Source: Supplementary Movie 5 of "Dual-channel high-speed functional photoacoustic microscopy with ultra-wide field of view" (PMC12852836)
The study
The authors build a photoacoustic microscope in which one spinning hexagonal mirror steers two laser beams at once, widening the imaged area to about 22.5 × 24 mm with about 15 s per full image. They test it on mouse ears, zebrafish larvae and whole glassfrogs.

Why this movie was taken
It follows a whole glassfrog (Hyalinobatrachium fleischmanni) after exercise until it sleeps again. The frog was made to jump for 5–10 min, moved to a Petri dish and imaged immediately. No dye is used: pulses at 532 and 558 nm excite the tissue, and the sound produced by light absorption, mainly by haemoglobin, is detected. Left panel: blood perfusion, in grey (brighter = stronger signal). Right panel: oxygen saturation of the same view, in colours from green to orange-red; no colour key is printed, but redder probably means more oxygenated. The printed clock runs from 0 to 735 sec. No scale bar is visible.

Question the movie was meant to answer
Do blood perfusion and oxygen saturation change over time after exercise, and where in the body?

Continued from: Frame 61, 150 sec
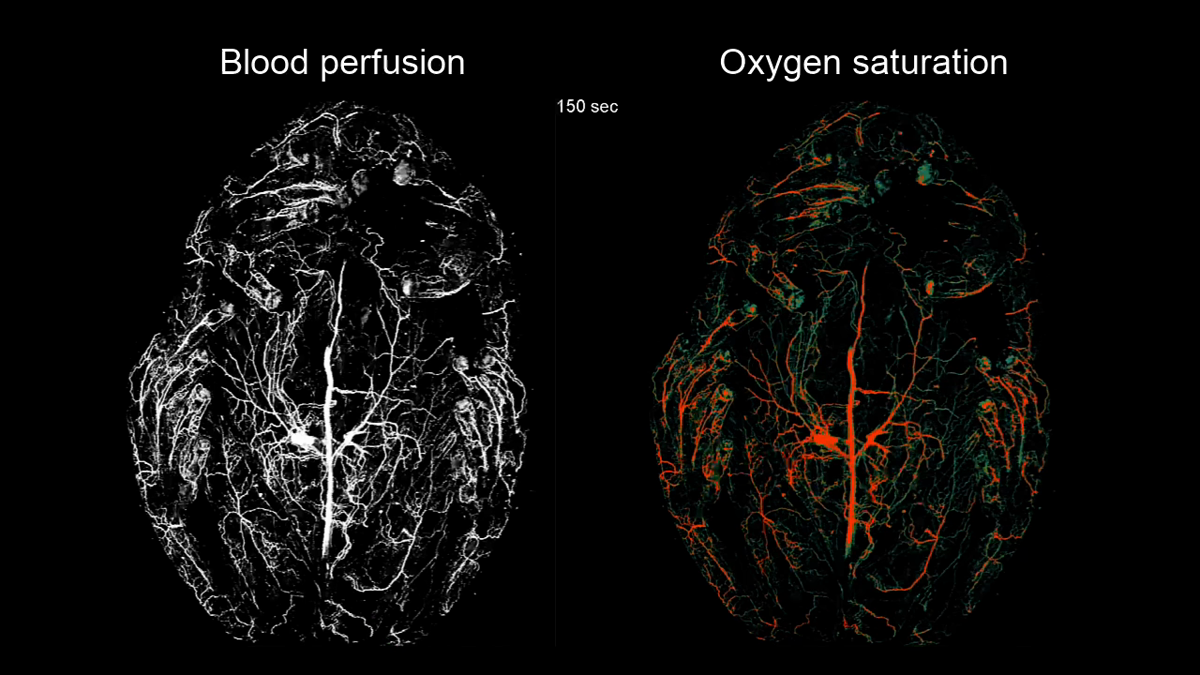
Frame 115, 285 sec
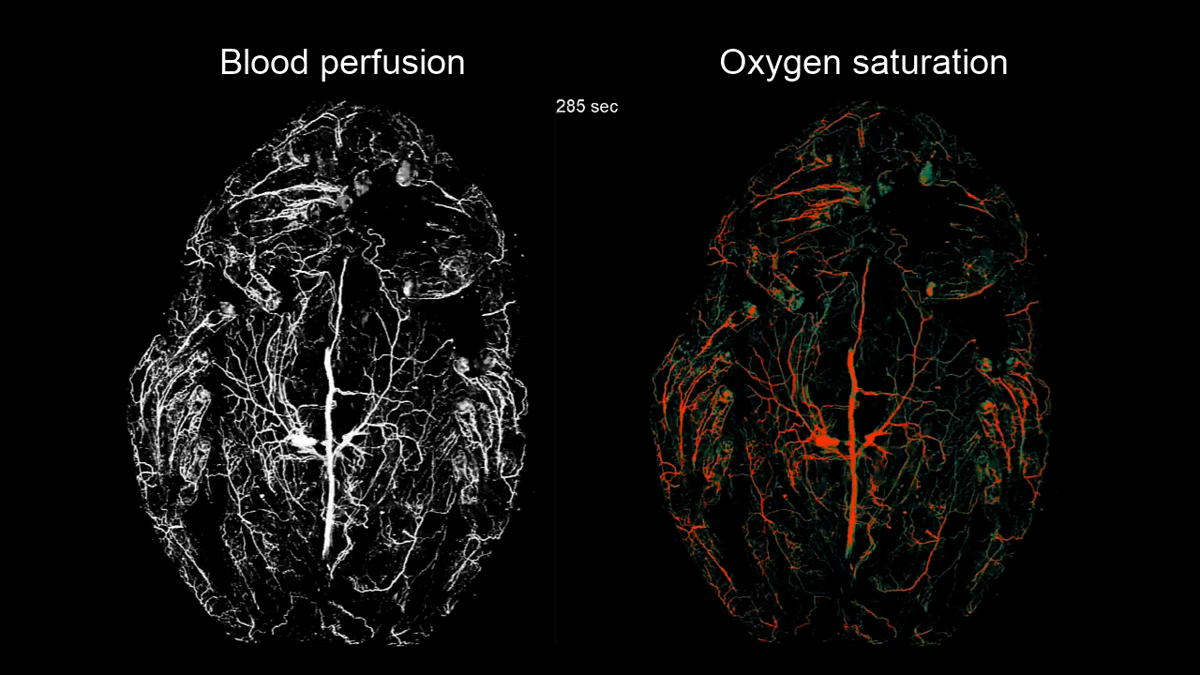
The glassfrog still has its red cells in circulation nearly five minutes after jumping. Compared between matching scans, haemoglobin signal in the belly plexus, head, limbs and midline vessel has stayed within a few percent or a little above its 150-sec level, so any storage phase has not begun detectably. Stopping movement is evidently not enough by itself; the frog may still be awake or repaying the cost of exercise, which this signal cannot distinguish.

The fine plexus tailward of the branch point is thinner than at 270 sec, and forelimb digits near the head are fuller, but this is the same opposite pairing that has alternated with every scan since the start. A breathing or posture rhythm that never slips against the scan over nearly five minutes is very unlikely. The pairing says nothing about blood moving between belly and limbs. The faint patch beside the upper midline vessel persists without growth, giving no sign of red cells building up there.

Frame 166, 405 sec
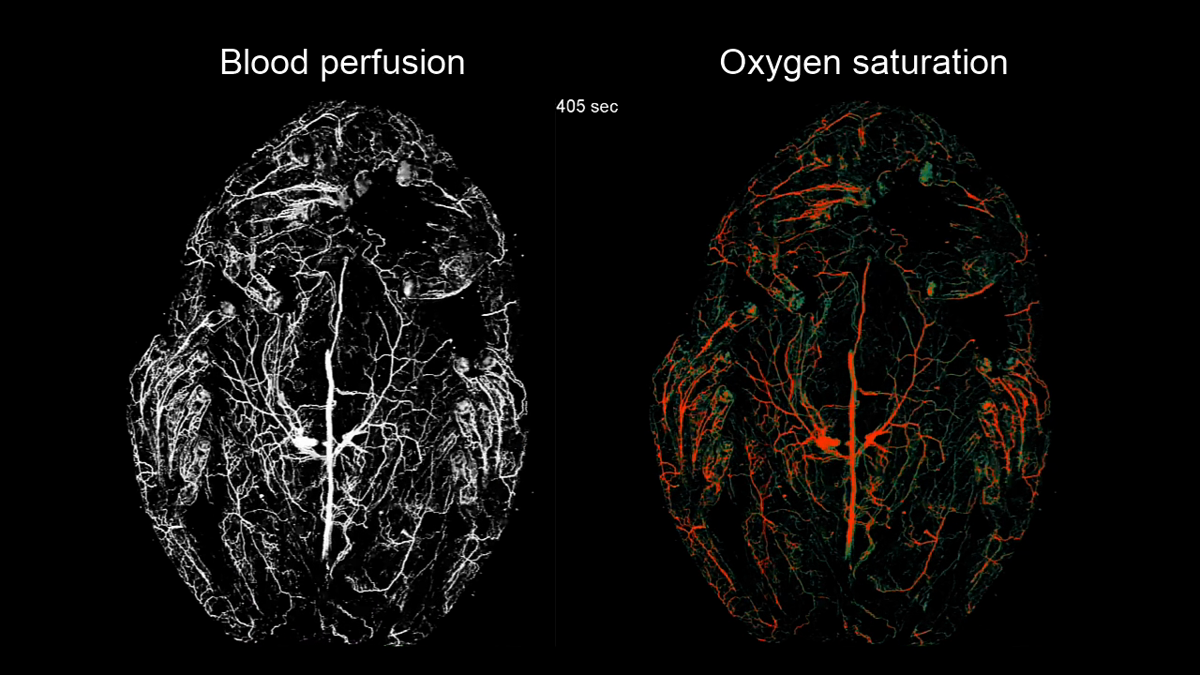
The glassfrog's limbs and head carry more haemoglobin signal almost seven minutes after jumping than they did at 285 sec, the opposite of storage. Between matching scans the folded feet gain 11-13%, the hindlimbs nearest the tail about 20%, and the head and forelimbs roughly 10-25%. The belly plexus gains only about 5%, and the midline vessel, already near the display's maximum, stays level. The rise built up over several scans of both kinds, so it is a slow trend. Small vessels of the limbs and head may be opening or admitting more red cells, perhaps as part of recovery, although a drift in signal strength or display is not excluded.

Many vessels also read slightly more oxygenated than before, including when vessels of equal signal strength are compared, so oxygen supply at least keeps pace.

The difference between 390 and 405 sec, with a fuller plexus in one and brighter forelimb digits in the other, is the scan-to-scan alternation seen throughout and needs no body tilt or change in artery tone.

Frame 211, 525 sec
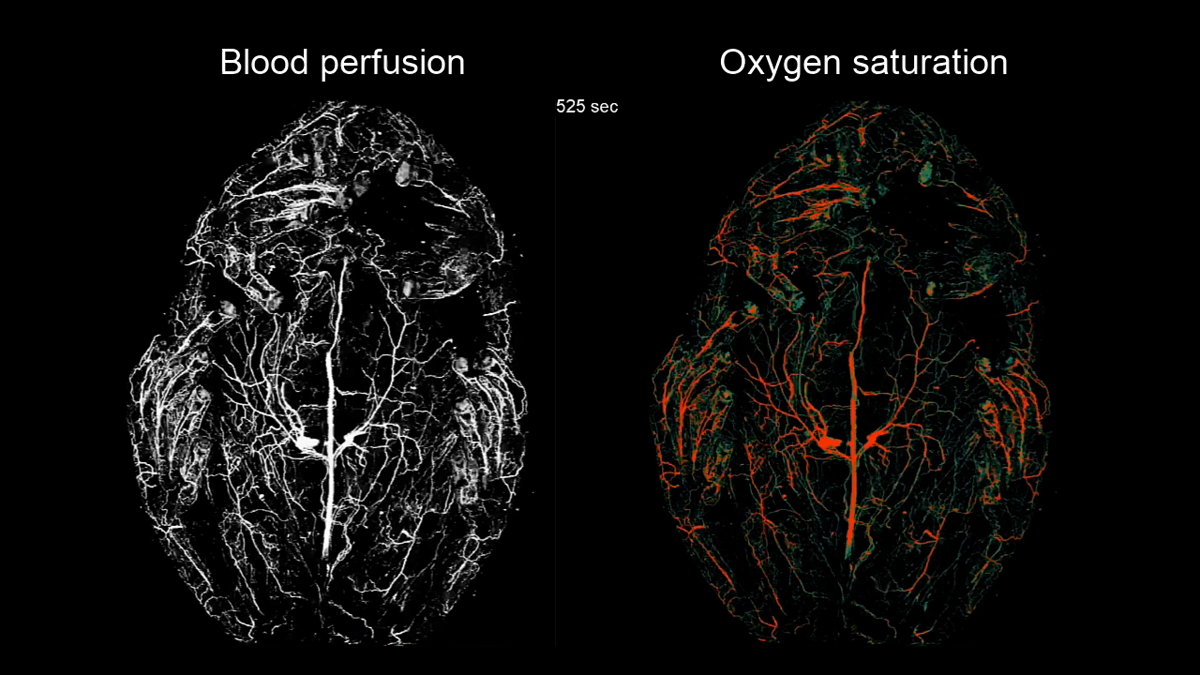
The glassfrog's circulation has begun to lose red-cell signal almost nine minutes after jumping, first along the midline vessel and in the tailward belly. Between matching scans at 405 and 525 sec, the midline vessel falls by 12-14%, the fine plexus by 12-15% and the hindlimbs nearest the tail by about 17%. The midline vessel also narrows slightly from about 495 sec. The fall appears from about 465 sec in both kinds of scan, so it is a slow trend on top of the usual alternation.

The loss is regional. The feet change by 5% or less, the head is if anything stronger, and the long parallel vessels headward of the branch point on one side stay well resolved. A uniform loss of sensitivity would dim them all. Less blood returning from the hindlimbs and pelvis would fit, if the midline is the abdominal vein, as would the earliest withdrawal of red cells; the movie cannot tell these apart.

The midline vessel still reads well oxygenated. The presumed deeper patch has not brightened, so no destination is visible yet.

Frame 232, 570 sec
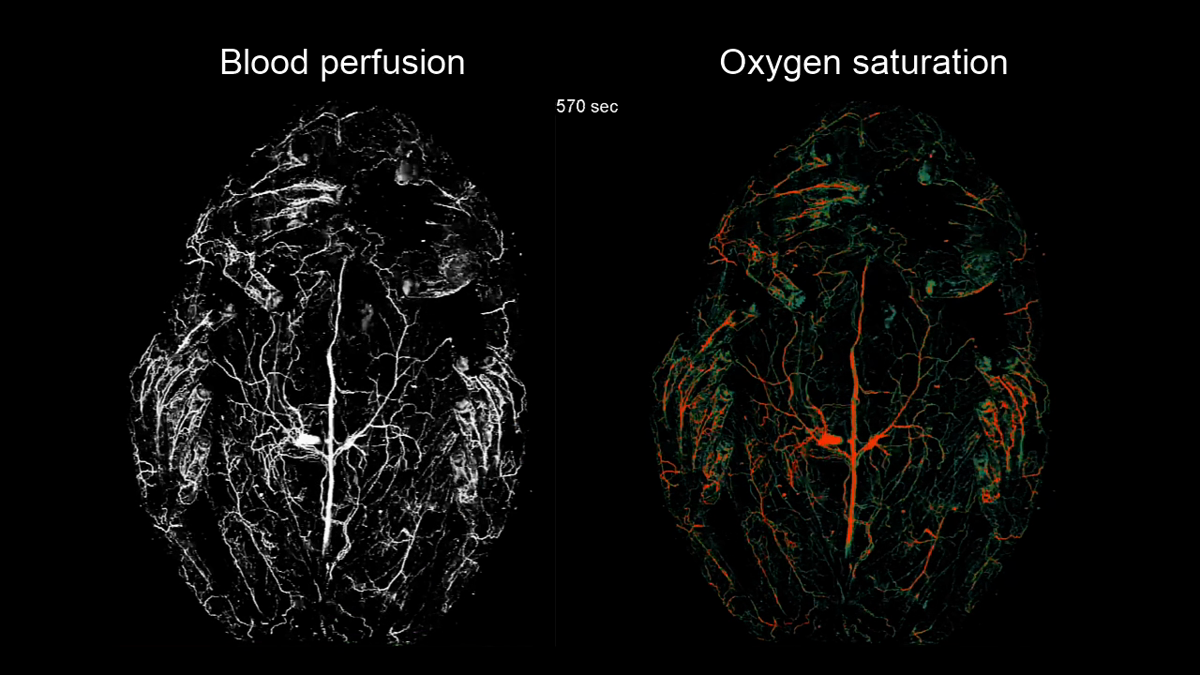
The glassfrog's early loss of red-cell signal spreads and speeds up. Between matching scans at 540 and 570 sec, the parallel trunk vessels headward of the branch point and the vessels of the head and throat each lose more than a quarter of their signal, the midline vessel and belly plexus about 15-20%, and the feet about 12-15%. The fall was already under way at 555 sec, when the parallel vessels on one side had dropped by about a fifth since 525 sec. The forelimb digits do not take part: they look weaker than at 555 sec only because of the scan-to-scan alternation.

The midline vessel is narrower, yet continuous and still reads well oxygenated. Many thinner limb and head vessels read less oxygenated, but vessels of equal signal strength have barely changed, so most of that shift follows the weaker signal.

The patch beside the upper midline vessel, barely visible before, becomes clearer as these vessels fade. Red cells collecting in a deeper organ would fit, but so would deeper tissue showing through once less blood lies above it. Both kinds of scan now agree on the fall, which makes withdrawal likelier than a brief shift in posture or focus.

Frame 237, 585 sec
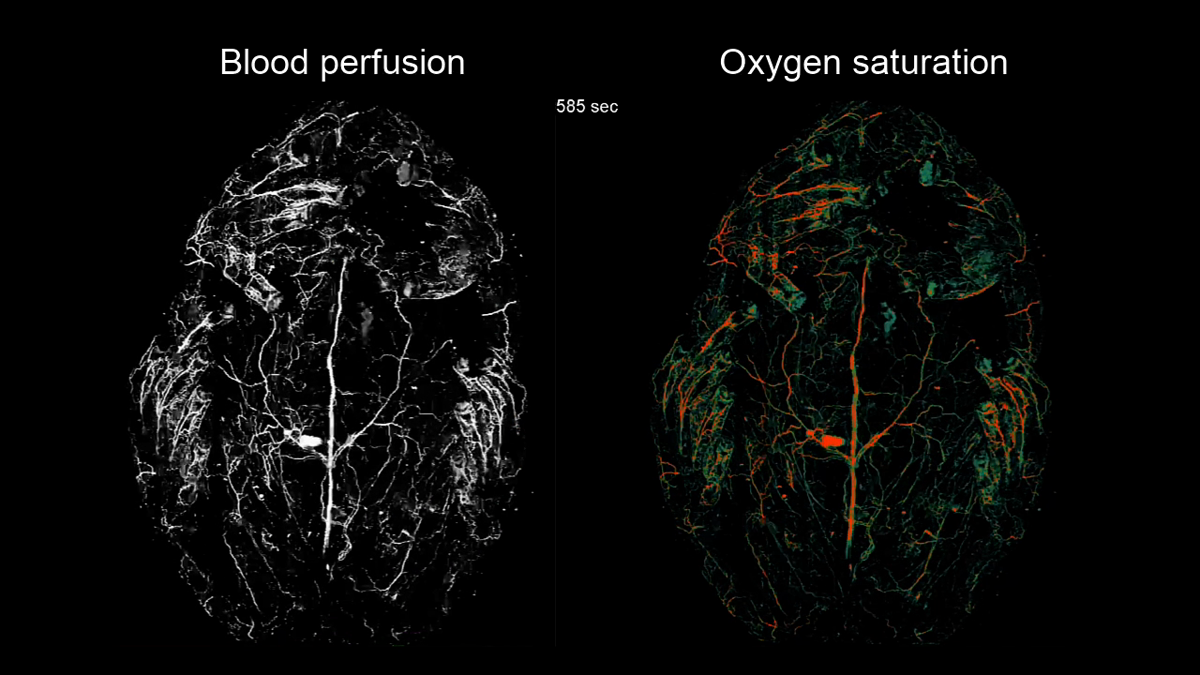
The glassfrog's trunk and hindlimbs now lose haemoglobin signal steeply, consistent with red cells leaving these vessels. Compared with the matching scan at 555 sec, the hindlimbs nearest the tail and the long trunk vessels lose about half, the fine plexus around the branch point more than 40%, the midline vessel and the feet about a quarter. The trees on both sides of the branch point become sparse and their parent branches thin.

The head falls too, by nearly a fifth, and the forelimbs by less than a tenth, so the withdrawal is body-wide but graded: belly wall and hindlimbs first, forelimbs last. Head and forelimb vessels look stronger than at 570 sec only because this kind of scan always favours them.

The midline vessel narrows further, and for the first time parts of it read less oxygenated. Its signal is still near the display's maximum, so weak signal explains this less easily; slower flow with continued oxygen use would fit. The patch beside the upper midline vessel brightens again, as blood pooling there would do, though its identity is a guess.

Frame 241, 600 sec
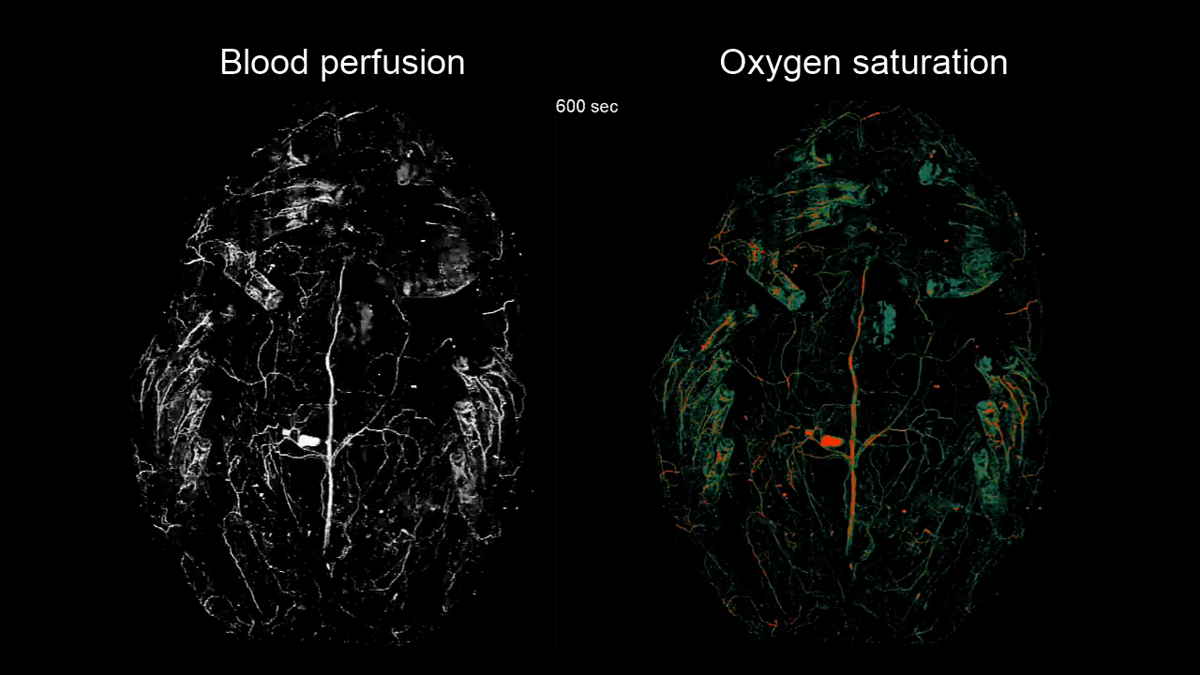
The glassfrog's loss of haemoglobin signal deepens across the whole body, making real red-cell withdrawal the likeliest reading. Since the matching scan at 570 sec, the long trunk vessels and tailward hindlimbs have lost 60-70% of their signal and thin into broken threads, the plexus more than half, the midline vessel about 40%, the head and feet over a third, and the forelimbs 15-25%. Both kinds of scan have now fallen, without a recovery between them. The very bright spot beside the branch point sits at the display's maximum, so it cannot show whether sensitivity has dropped, but the uneven loss, deep in the belly and shallow in the forelimbs, argues against a simple loss of sensitivity.

The patch beside the upper midline vessel brightens and spreads, as it would if red cells were collecting in the liver, though its identity is a guess. It reads less oxygenated, as do diffuse areas of the digits and many forelimb vessels. Vessels of equal signal strength also read less oxygenated than before the fall, so weak signal alone does not explain this. Deeper tissue showing through as overlying vessels empty could still add to the patch.

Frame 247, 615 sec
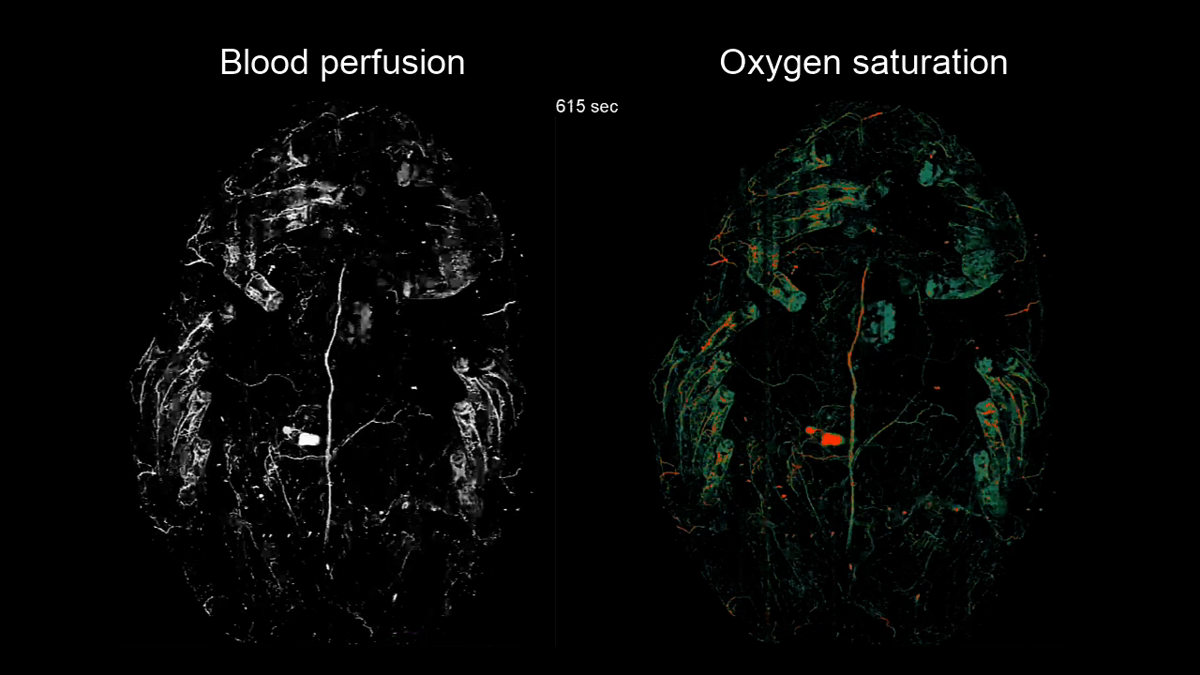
The glassfrog's belly wall and tailward hindlimbs continue to lose circulating red cells, or at least their signal. The long vessels flanking the midline headward of the branch point almost vanish, the plexus tailward of it breaks into fragments, and one main side branch shrinks to a thin thread. These regions now hold roughly a tenth to a quarter of their resting signal. The midline vessel is narrower still, at about 30%, and its tailward part reads less oxygenated, as would fit less, slower or more oxygen-depleted blood returning from the hindlimbs.

The surviving belly vessels look thin but sharp, whereas defocus should blur them, so real emptying or constriction gains ground. A changed imaging plane isn't excluded.

The extremities lose signal too, but less: the folded feet and the head keep about half, and the forelimbs about two thirds. Their small vessels may hold red cells longer, or skin pigment may supply part of what remains. The patch beside the upper midline vessel is about 60% stronger than in the matching scan at 585 sec and still reads poorly oxygenated, compatible with red cells pooling in the liver, though its identity remains a guess.

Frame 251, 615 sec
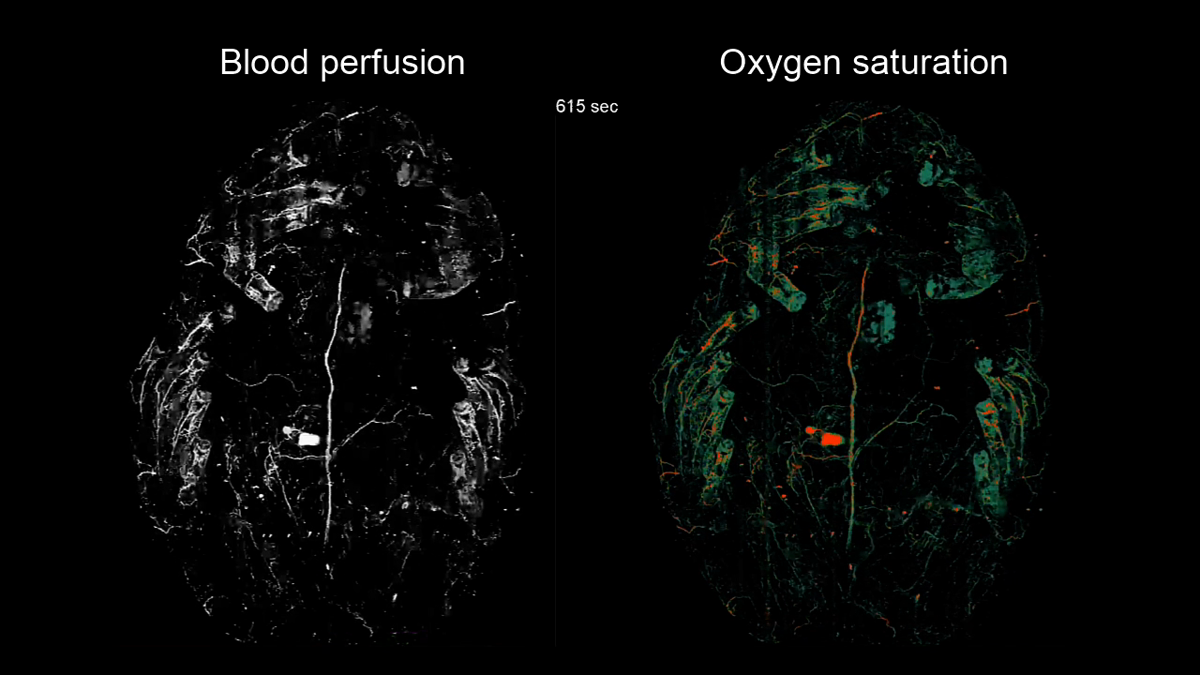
The glassfrog's circulation shows no change here. The clock stays at 615 sec, and the narrowed midline vessel, the sparse belly-wall branches, the digits and the patch beside the upper midline vessel keep the same filling and saturation. This is most likely one scan held on screen, so it cannot show whether the belly wall keeps losing red cells.

The held scan does show a gradient along the midline vessel, which reads more oxygenated toward the head than toward the tail. If this is the ventral abdominal vein, with blood flowing headward to the liver, oxygen-depleted hindlimb blood may be mixing with oxygen-richer blood from belly skin, although few tributaries remain visible there. Weaker signal tailward could also contribute.

The very bright spot beside the branch point reads uniformly as highly oxygenated, but it may be pigment or gut contents rather than blood, so its saturation value is unreliable.

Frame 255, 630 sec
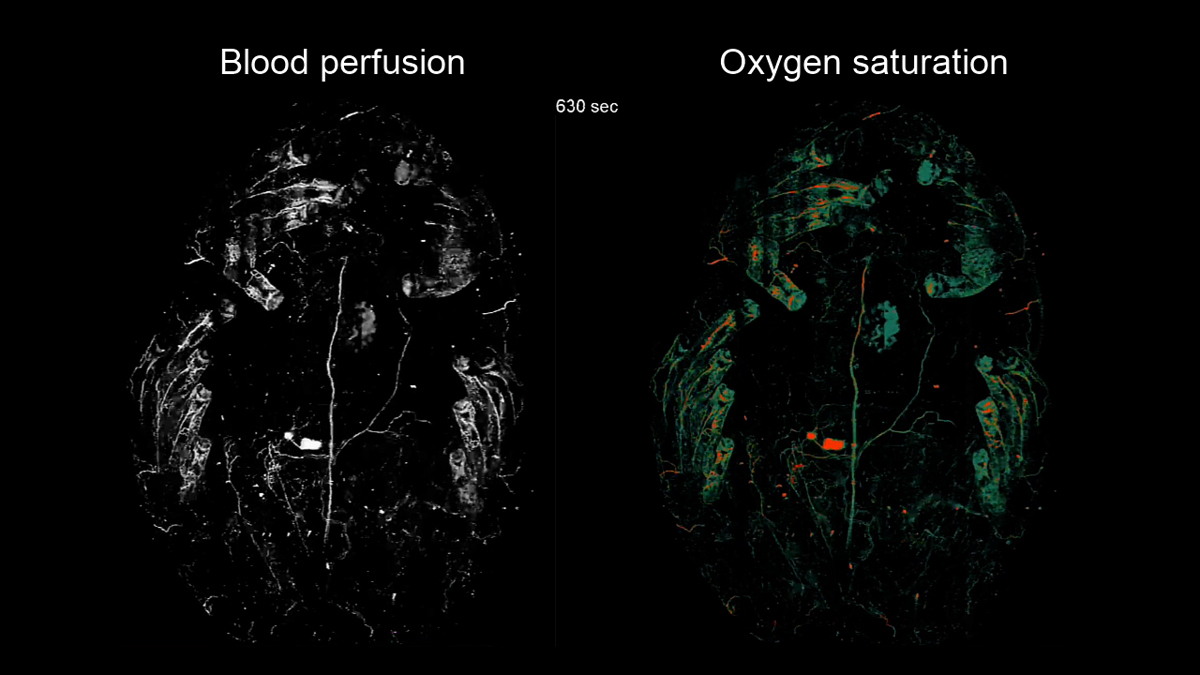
The glassfrog's midline vessel now seems to carry less oxygenated blood: its oxygen-rich stretch retreats toward the head, and much of its middle reads poorly oxygenated. The vessel is thinner but continuous, and it reads lower than other vessels of similar signal strength, so a real fall in saturation is credible here. Slower flow with continued oxygen use, or less inflow of oxygen-rich skin blood, could cause it.

The belly wall doesn't simply keep emptying. A long vessel on the patch side of the midline, visible at 600 sec and missing at 615 sec, is back from the branch point toward the forelimb, while a fine thread on the opposite side disappears. A few red cells probably still pass through these vessels intermittently, although successive scans also sample the belly slightly differently.

The midline vessel has about half its signal of the matching scan at 600 sec, but the head is unchanged and the feet fall little, so the fast phase of the loss is ending there. The patch beside the upper midline is at its strongest so far, three times its resting level. Red-cell withdrawal remains likely, though uneven.

